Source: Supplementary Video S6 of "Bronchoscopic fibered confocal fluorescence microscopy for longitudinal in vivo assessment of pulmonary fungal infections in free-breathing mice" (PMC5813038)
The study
The authors pass a thin fibre-optic microscope probe through the mouth and trachea into the lungs of living, anaesthetised, free-breathing mice, and test whether it can be used repeatedly to follow lung infections with Aspergillus or Cryptococcus fungi.

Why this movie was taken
It is given as a representative full image sequence from the lung of a female BALB/c mouse, 24 days after intranasal instillation of GFP-expressing Cryptococcus gattii (strain R265), a yeast. Companion videos show an Aspergillus-infected and a non-infected lung. Green is fluorescence collected at 505–700 nm under 488 nm excitation; GFP is carried by the fungus, and host tissue is not labelled. Single panel, blunt S-300 probe (0.3 mm tip, circular field of view). The operator moves the probe through different parts of both lungs during acquisition, and the animal breathes, so the field can shift. Sequences lasted about 1.5 min; frame interval and scale are not given, and no clock is printed.

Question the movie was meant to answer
What fluorescent signal, if any, can the probe detect inside the infected lung, and what are its shape, number and distribution as the probe moves?

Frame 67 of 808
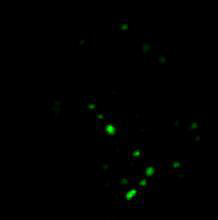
The yeast *Cryptococcus gattii* is established in this mouse's lung 24 days after it was inhaled, and cells carrying GFP lie within reach of the probe. In other work, inhaled cells settle in the airways and alveoli, grow as round budding yeasts, and wrap themselves in a thick polysaccharide capsule that blunts uptake by macrophages. R265, an outbreak strain, is known for lung disease in which yeasts accumulate amid a weak inflammatory response. Only the fungal cell bodies make GFP, so capsule, alveolar walls and immune cells should stay dark apart from any autofluorescence. The experiment asks whether a fibre passed down the airway can find these cells in a breathing animal, and how they are distributed.

Here the fungus appears as more than a dozen separate, compact, roundish spots with no filaments, as expected of a yeast rather than a hyphal mould. They are unevenly spread, with the brightest loosely grouped; unlabelled capsule may help keep neighbours apart. One elongated, two-lobed spot could be a budding pair or two touching cells. Dimmer spots are probably yeasts farther from the focal plane or with less GFP, though host autofluorescence could explain the faintest. Whether any yeast sits inside a macrophage cannot be told.

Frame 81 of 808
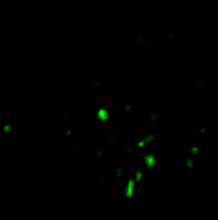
The infected lung tissue moves against the probe and carries its yeasts with it. A chain of four *C. gattii* cells, ending in the elongated spot, keeps its order as it lurches across the field and returns, so these cells are probably held in tissue or mucus rather than floating freely. If the 808 frames span the stated 1.5 min, this took under two seconds, which fits a breath, although probe movement could do the same.

At the extreme of the shift, a cluster of about six yeasts came into view off to one side, then vanished. The brightest yeast faded or left focus and came back, which supports depth rather than GFP content as one cause of dim spots. The fungus is therefore patchy, and one view undercounts it.

The elongated spot ends longer and more upright, far too quickly for growth or budding. Motion during scanning or tilting of a cell pair is likelier, and its small neighbour is stretched the same way.

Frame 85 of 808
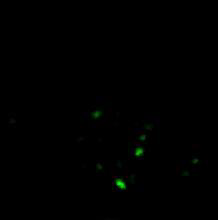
The infected lung briefly carries nearly all its yeasts out of the probe's thin in-focus layer, then brings them back. Only one clear *C. gattii* spot, which cannot be matched to a known cell, and a few faint ones remain midway before the chain reappears. At the estimated frame rate this takes about half a second, consistent with another breath or probe jolt, and far too fast for killing, clearance or loss of GFP.

The tissue does not return exactly to its starting position. The chain's large round cell shifts one way while a nearby pair shifts the opposite way, so the tissue probably flexes or tilts beneath the probe. The previously brightest yeast is now dim and the chain's smallest cell almost invisible, while the elongated spot stays bright, as expected if the cells lie at different depths.

That spot is again short, oblique and two-lobed, confirming that its lengthening was not growth. A budding or touching pair remains plausible.

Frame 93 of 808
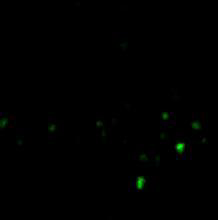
The infected lung slides and probably deforms against the probe, spreading its yeasts apart in the view and bringing others into reach. The two brightest *C. gattii* cells, the elongated one and the large round one, move together at first, then partly return. If brightness and shape identify them correctly, their separation grows by nearly half. Division or migration could not do this in the estimated second; stretch or shear from a breath or probe push could, though scanning distortion may add to it.

The chain can no longer be recognised, which weakens the earlier reading that its cells were held as a unit. They may lie at different depths and only have looked aligned. About five yeasts come into reach on the far side of the field, one of them briefly as bright as the elongated cell, and by the end only a few dim spots remain there. The formerly brightest yeast has also faded or left focus, so the focal layer is sampling a shifting slice of a scattered population.

The elongated cell turns upright again, supporting a tilting pair or motion distortion over growth.

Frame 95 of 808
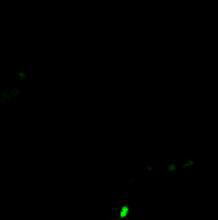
The infected lung makes another fast shift against the probe, taking most of its *C. gattii* out of reach within two frames, roughly a fifth of a second by the estimated rate. The elongated yeast stays bright as it slides toward the edge of the field, so GFP is still being detected normally. The large round cell that rivalled it is gone, or survives only as one of three dim spots. Loss of focus is the likely cause, because a living yeast cannot shed its GFP that quickly, and it puts the two cells at different depths. Compression may also have erased the faintest yeasts.

On the far side, two faint signals lie where none was seen before, probably other yeasts brought into the layer. With no sure match for the round cell, the stretch suggested earlier cannot be tested here.

The elongated yeast is oblique and two-lobed again, which keeps a budding or touching pair plausible and shows no growth.

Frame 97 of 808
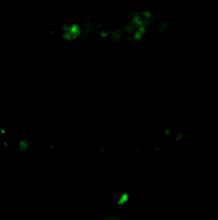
The infected lung shifts again and brings two dense groups of *C. gattii* into the probe's reach from one image to the next, within about a fifth of a second by the estimated rate. One is a compact, lobed clump with one bright part; the other is a curved string of about four or five yeasts. Nothing was detected there before, so these are existing cells entering the focal layer, not new growth. The elongated yeast moved only slightly, and in a direction that would carry neighbours outward past the clumps' side of the field. They therefore probably arrived by a change in depth or local tissue flexing rather than by sliding in from beyond the edge.

Yeasts this closely packed show that the fungus is not only scattered single cells, so capsule does not visibly space them all apart. Budding daughters staying together, an alveolus holding several yeasts, or uptake by a macrophage could each produce such groups. The elongated yeast stays oblique and two-lobed.

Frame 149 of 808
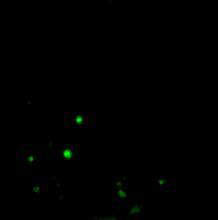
The infected lung holds a much denser *C. gattii* population than the earlier views suggested. In about six seconds by the estimated rate, the probe meets loose groups of yeasts, then a crowded patch of 40 to 50 cells, a sparse rim of a dozen or so, a second crowd of about 50, then oblique bands of a few dozen, and finally a sparse area with two bright round cells and several dimmer ones. Multiplication cannot fill a field in seconds and clearance cannot empty it, so the probe is probably crossing tissue, with breathing adding shifts in depth.

The fungus is therefore patchy, with rich patches beside almost empty areas. Each patch probably descends from yeasts that multiplied locally, and its outline may follow airspaces, though unlabelled host tissue cannot confirm this. Even in the crowd, most cells are separated by dark gaps, which fits unlabelled capsule.

Twice, long thin signals appear: one at the start, then several near-parallel ones, up to about a sixth of the field, just before the view empties. They occupy only part of the field, slant together, and are gone within an image or two while cells elsewhere stay round. The lung moving during line-by-line scanning probably smears round yeasts into these streaks; hyphae would not vanish so fast. The elongated yeast can no longer be followed reliably.

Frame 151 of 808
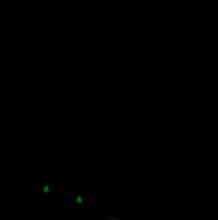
The infected lung moves again against the probe and leaves it almost without *C. gattii* in reach, within two frames or about a fifth of a second by the estimated rate. The two bright round yeasts are gone or dimmed beyond recognition. Only two dim cells and part of a third at the field's edge remain, and none can be matched with confidence. A purely sideways slide should have kept the survivors bright, so the tissue probably also shifted in depth, with a breath or probe movement as the likely driver. Killing or loss of GFP could not act this fast.

Even strongly brightened, the rest of the field shows no further yeasts and no glow from alveolar walls. Host autofluorescence is therefore below detection here, which favours the fungus as the source of the brighter spots, although compression may hide the faintest signals. This view may be a fungus-poor gap or simply the wrong depth, so it cannot be read as uninfected lung.

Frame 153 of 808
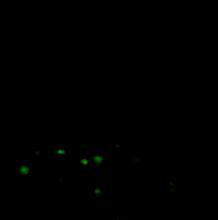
The infected lung shifts back against the probe and returns *C. gattii* to reach: five distinct yeasts now give GFP signal where two dim cells and an edge fragment lay before. The change is complete from one image to the next, within about a fifth of a second by the estimated rate. A breath or probe movement could do this; growth could not. Images are repeated in the file, so the unchanged view that follows does not show that the tissue paused.

None of the earlier dim cells can be matched confidently. The newcomers may have risen into the focal layer or slid in from beyond the edge where the earlier cells sat, or both. Either way, the near-empty view was a sampling gap beside existing yeasts, as cautioned before.

The five are compact and mostly well separated, while several much fainter spots are probably deeper yeasts. The opposite half of the field stays dark, which fits patchy infection, although poor contact or the wrong depth there would look the same.

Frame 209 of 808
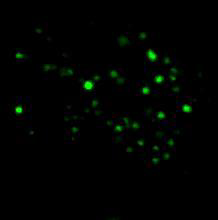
The infected lung brings another dense patch of *C. gattii* to the probe and then stays with it. Over about six seconds by the estimated rate, the five yeasts give way to roughly 40. The field fills mostly in the first half, as the probe meets changing sets of cells, far too quickly for multiplication.

For the last three seconds or so, one constellation persists: an elongated bright cell, two round cells beside it, another bright pair below and a looser group of dimmer yeasts. They keep roughly the same neighbours, so they are probably lodged in tissue or mucus rather than drifting free. Their spacing still changes: the two round cells move apart, then closer. If the brightest round cell is followed correctly, its distance to the elongated one roughly halves. Breathing or probe pressure probably deforms the tissue, although scanning distortion may contribute.

The elongated cell turns from upright to oblique, which suits a tilting budding or touching pair, but it cannot be linked to the earlier one. All the yeasts remain compact, without filaments.

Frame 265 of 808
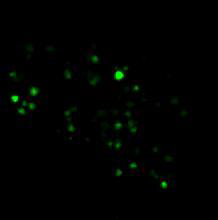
The infected lung now holds one neighbourhood of *C. gattii* in reach while rocking against the probe. The brightest round yeast, with a small dim companion, can probably be followed through the six or so seconds. With the band of cells trailing from it, it swings by nearly half of the field and back, in abrupt jumps followed by slower drifts, as breathing could cause, though the jumps are unevenly spaced and probe movement could do the same.

A tight group of four yeasts around a smaller, dimmer fifth appears partway through and keeps its order for nearly four seconds, partly cut by the edge of the field. Such a group was probably left by local budding and is held by tissue, mucus or perhaps a macrophage; the small cell could be a daughter or simply deeper. Its distance from the brightest yeast first shortens by about a seventh, then grows by roughly a fifth while their relative direction shifts. Such a reversible change suggests that the tissue between stretches and recoils or tilts, unless scanning distortion does it. The earlier elongated cell can no longer be identified. Still no filaments appear, and nothing here indicates growth or killing.

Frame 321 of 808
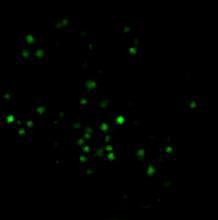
The infected lung keeps one *C. gattii* neighbourhood against the probe while repeatedly shifting and flexing. The group of four yeasts slides to the edge of the field, is only partly visible for a while, then returns; before and after that gap, about three seconds apart by the estimated rate, it has much the same arrangement and similar cells around it. Recurring return suggests breathing around a roughly held probe, although hand movement remains possible.

The group, again with its dim central cell, is probably lodged in tissue or mucus. It is not rigid: after the gap, if the cells are matched correctly, the inward-lying member sits about half as far again from the brightest member, while the other two move out less. Local stretch could do this, which weakens uptake in one macrophage as the explanation.

During the gap the yeasts line an arc along the far side with a nearly empty centre, which could be an airspace or cells at another depth. In the last second or so, a loose cluster of about ten yeasts enters and keeps roughly its place, perhaps descendants of local budding. The brightest yeast followed earlier cannot be traced through this change. All the yeasts stay compact, without filaments.

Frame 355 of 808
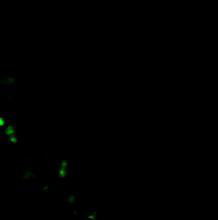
The infected lung moves its loose cluster of *C. gattii* across the probe as a unit, then out of reach. A curved strand of four yeasts, a close pair and the dim cell between them keep their order through a slide of about one-seventh of the field. This strengthens the view that they are lodged in tissue or mucus, though it does not show that they descend from one cell. The brightest yeast has no clear counterpart after the slide, so it may lie at another depth and have left focus.

About two seconds in, by the estimated rate, nearly all of the cluster vanishes within two-thirds of a second. Yeasts then remain only along one side. Probe tilt, movement off a rich patch or an intervening airspace could leave such a lopsided view; killing is too slow.

The sparse strip stays much the same for about half a second, then briefly widens to some fourteen yeasts, including a row farther along the strip, and narrows again to about eight. The missing cells were therefore still close by. A yeast on this strip gains a brighter small companion, probably from local flexing or refocusing. The two may be mother and bud, but no growth is shown.

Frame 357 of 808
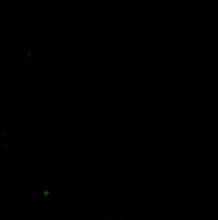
The infected lung moves again and takes nearly all of its *C. gattii* out of the probe's focal layer from one image to the next, within about a fifth of a second by the estimated rate. The bright yeasts at the edge of the field and the possible mother and bud are lost, or too dim to recognise. One weak spot remains close to where a dim yeast lay before. If it is the same cell, the tissue hardly slid, so a change in depth or loss of probe contact is the likelier cause, driven by a breath or hand movement. A sideways jump onto other yeasts cannot be excluded. Killing or loss of GFP is far too slow.

The few other traces, seen only with strong brightening, may be deeper yeasts or compression remnants. Alveolar walls still give no detectable glow, so the darkness cannot separate fungus-free tissue from an airspace or the wrong depth.

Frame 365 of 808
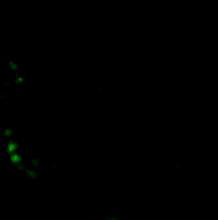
The infected lung first slips wholly out of the probe's reach, with no *C. gattii* detectable for about half a second by the estimated rate, then a few faint yeasts return along one side and two bright ones follow, all in under a second. A breath or hand movement probably broke and restored contact or depth, because growth could not produce these cells so fast and killing could not remove them.

The bright two lie almost touching, with a dimmer cell on one side and two or three faint ones on the other in a loose curve, while another dim pair sits farther along the same edge. The weak spots seen before the blackout cannot be matched by one common shift, so the tissue may have slid or flexed as well.

The bright pair are similar in size, so they could be a mother and a well-grown daughter or simply neighbours. Yeasts still occupy little beyond one side of the field. That may mean tilted contact, with the rest of the probe facing an airspace or out-of-focus tissue, but a genuine edge of a fungal patch would look the same.

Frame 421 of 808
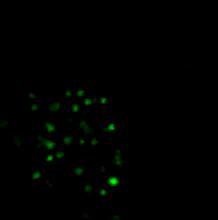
The infected lung slips out of reach twice more, then brings rich patches of *C. gattii* back to the probe, so the sparse and dark views were gaps beside abundant fungus. Over about six seconds by the estimated rate, the field goes dark briefly, roughly a dozen scattered yeasts appear, the field nearly empties again, and an elongated band of about 40 then fills it. A smaller, flatter cluster of about 20 follows, then another crowded band of about 40, and finally a looser group of about 25. These swings are too fast for growth or clearance, and probably reflect breathing and probe movement.

The two crowded bands, two to three seconds apart, may be the same site revisited: each has a large bright yeast below it and a smaller one at a similar distance to the side. Their other cells cannot be matched securely. That bright yeast may persist into the last view, where many others are dimmer, as a small shift in depth would produce.

As the first band gives way to the flatter cluster, three or four neighbouring yeasts are drawn out into parallel streaks for one image while those around them stay round. This is probably motion during scanning, and the flatter cluster could be the same band shifted or squeezed. Most yeasts remain spaced apart, which fits unlabelled capsule. A dim stack of two or three spots is probably yeasts overlapping or budding; no lasting filament appears.

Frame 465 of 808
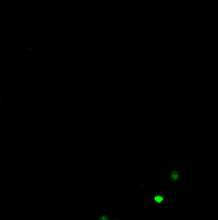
The infected lung moves through a patchy *C. gattii* population again: over about five seconds by the estimated rate, a crowd of more than 40 yeasts comes into reach, thins to about ten along one side, splits into two loose groups, gives way to some 25 spread-out cells, then drops to three within the last half second. Such swings are too fast for growth or clearance, so tissue or probe movement is the likely cause.

The two-group view lasts longest, about 1.5 seconds. If brightness and position identify them correctly, a large and a dim yeast on one flank and the brightest on the other keep nearly the same spacing while shifting and turning slightly, so they are probably lodged in tissue or mucus. The nearly empty gap moves with them, which suggests a feature of the tissue, perhaps an airspace, vessel or yeasts at another depth, rather than a blind part of the probe.

As the crowd leaves, and again as the two groups break up, several yeasts become elongated streaks in part of the field for a single image, while others stay round. Rapid tissue motion during scanning is the likely cause, rather than hyphae. The final three yeasts cannot be matched to earlier ones.

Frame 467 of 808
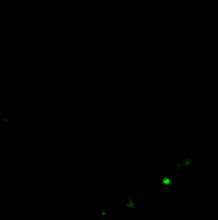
The infected lung slides slightly against the probe, carrying its few *C. gattii* inward from the edge of the field. The bright yeast moves by about a twelfth of the field in two frames, roughly a fifth of a second by the estimated rate. Its dimmer neighbour shifts in a similar direction and keeps almost the same distance from it, so the two are probably lodged in the same tissue or mucus. The line between them turns by about 15 degrees, while the neighbour fades, which suggests tissue or probe tilt with a small change in depth.

Two weak yeasts now lie where one sat at the edge. At least one has probably slid in from outside the field, but neither fits a rigid turn of the trio, so that earlier cell cannot be matched unless the tissue also flexed. Growth could not act this fast. The rest of the field stays nearly empty, with only one faint trace on the opposite flank, which leaves fungus-poor tissue, an airspace and wrong depth all possible.

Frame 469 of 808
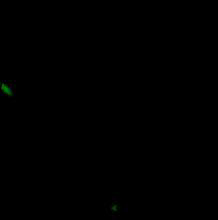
The infected lung jolts against the probe again and swaps which *C. gattii* lie in reach. The bright yeast and its dimmer neighbour are lost, or too dim to detect, from one image to the next, within about a fifth of a second by the estimated rate. Loss of GFP or killing is far too slow, so a breath or hand movement probably changed depth, slid the tissue, or both.

One weak yeast remains near where two dim ones lay, but no single shift links it and the other signals to the earlier cells. On the opposite flank, a brighter, oblique, elongated signal now sits at the field's edge, away from the faint trace seen there before. It may be a yeast smeared by motion, a budding or touching pair, or cells cut by the edge; its shape is too poorly resolved to call a filament. Its appearance shows that this flank can detect fungus, so its earlier darkness was not simply a blind part of the probe.

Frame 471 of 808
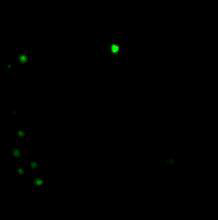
The infected lung shifts against the probe once more and brings *C. gattii* back into reach. Seven distinct yeasts and about three fainter spots now give GFP signal where two signals lay two frames earlier, roughly a fifth of a second by the estimated rate. Budding cannot act this fast, so a breath or hand movement probably restored depth or contact, or slid a new patch in.

No single shift carries both earlier signals onto current yeasts, so sliding alone does not explain the change unless the tissue also flexed or changed depth. Five yeasts form a loose, spaced cluster along the flank that held the elongated signal, perhaps a local colony. The brightest yeast sits alone in an area that was empty, while the opposite flank is now almost dark.

No elongated signal remains. If the round yeast nearest its former site is the same cell, motion smear or clipping at the edge made the oblique shape, but that match is insecure.

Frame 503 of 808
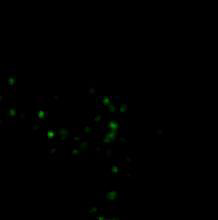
The infected lung slides against the probe, bringing a sparse group of *C. gattii* farther into view, then exposes a much richer patch of about 30 yeasts, all within about two seconds by the estimated rate. A set of cells keeps its broad arrangement while sliding about an eighth of the field, so they are probably lodged in tissue or mucus.

As the rich patch enters, several signals become long, oblique streaks, while other cells remain round. Similar slants and their rapid loss suggest motion smear during line-by-line scanning, not hyphae. This strengthens that reading for the earlier elongated edge signal.

About twenty yeasts then hold nearly still for roughly two-thirds of a second. A bright pair appears below them with the same spacing as one seen a second earlier, probably the same cells returning to focus.

Finally the pair disappears, the remaining yeasts dim, and their arrangement can no longer be matched, as a breath or probe movement could cause. A lobed clump now visible may be budding or overlapping cells; no growth is shown.

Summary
GFP-expressing *C. gattii* yeasts occupy this lung 24 days after inhalation, as compact, mostly spaced cells in uneven patches. In other work, such yeasts bud locally inside a thick capsule. Here, the changes come mainly from the breathing lung and the probe moving against each other. Times assume 808 frames in 90 seconds; most images are stored about twice, so nothing faster than about 0.2 s is resolved.

At about 7 s (frame 67), more than a dozen yeasts lie in reach. By about 11 s (97), jolts of the lung have replaced most of them with two tight groups. Patches of 40 to 50 cells are reached at about 12–14, 20–25, 30–32, 43–47 and after 56 s, with near-empty or dark views at about 9, 17, 40–42 and 52 s. Between 23 and 38 s, groups often keep their order while sliding, so they are probably lodged in tissue or mucus. Many shifts are an abrupt jump followed by slower drift, often about a second apart, which suits breathing, but the timing is too uneven to prove it. No growth, killing or clearance is shown.

The notes stop at 503. Afterwards a rich patch stays in reach until about 65 s; the field is then mostly dark, apart from a pair of yeasts held at about 73–77 s and a few bright cells near 79 s.

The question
Partly answered. The probe clearly detects fluorescent signal inside the infected lung. Its shape is compact and roundish, sometimes two-lobed or clumped (frames 67, 97, 265). Streaks appear for an image or two during fast movement (99, 143, 397, 425, 453, 487) beside cells that stay round, so they are probably motion smear, and no lasting filament is seen. The companion Aspergillus recording shows threads and diffuse glow instead. The number ranges from none (359, 367) or one or two spots (151, 357) to roughly 50 (125), with about two dozen in 421. The distribution is patchy, with crowded areas beside sparse ones.

GFP yeasts are the likely source: the companion recording of a non-infected lung is almost black, although its display scaling may differ. Total burden and anatomical location stay open, because tissue is unlabelled, views may repeat, and dark areas could be airspace or the wrong depth.

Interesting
First, one yeast often far outshines its neighbours and looks larger (frames 265, 421). It could be an enlarged cell, which the *C. neoformans*/*C. gattii* complex can form (PMC7549989), or simply a cell with more GFP or in better focus. Confidence in enlargement is low: only spots that saturate the display look wider, by about a third, while unsaturated spots have the same width whatever their brightness. Measuring cell bodies and capsule in cleared lung or lavage, with DNA content, would test it.

Second, tight groups occur among spaced yeasts (97, 265, 503). They could be unseparated daughters, yeasts inside macrophages, or overlap in depth. The grouping is fairly certain, its cause is not, and the spreading of the group followed to 321 weakens uptake by a single macrophage. A macrophage label and three-dimensional histology would separate these.

Third, a nearly empty gap moved with flanking yeasts for about 1.5 s before 465. It could be an airspace, a vessel or out-of-focus tissue. Confidence that it belongs to the tissue is moderate. A vascular dye and wall label, with the probe held still and breathing recorded, would identify it.

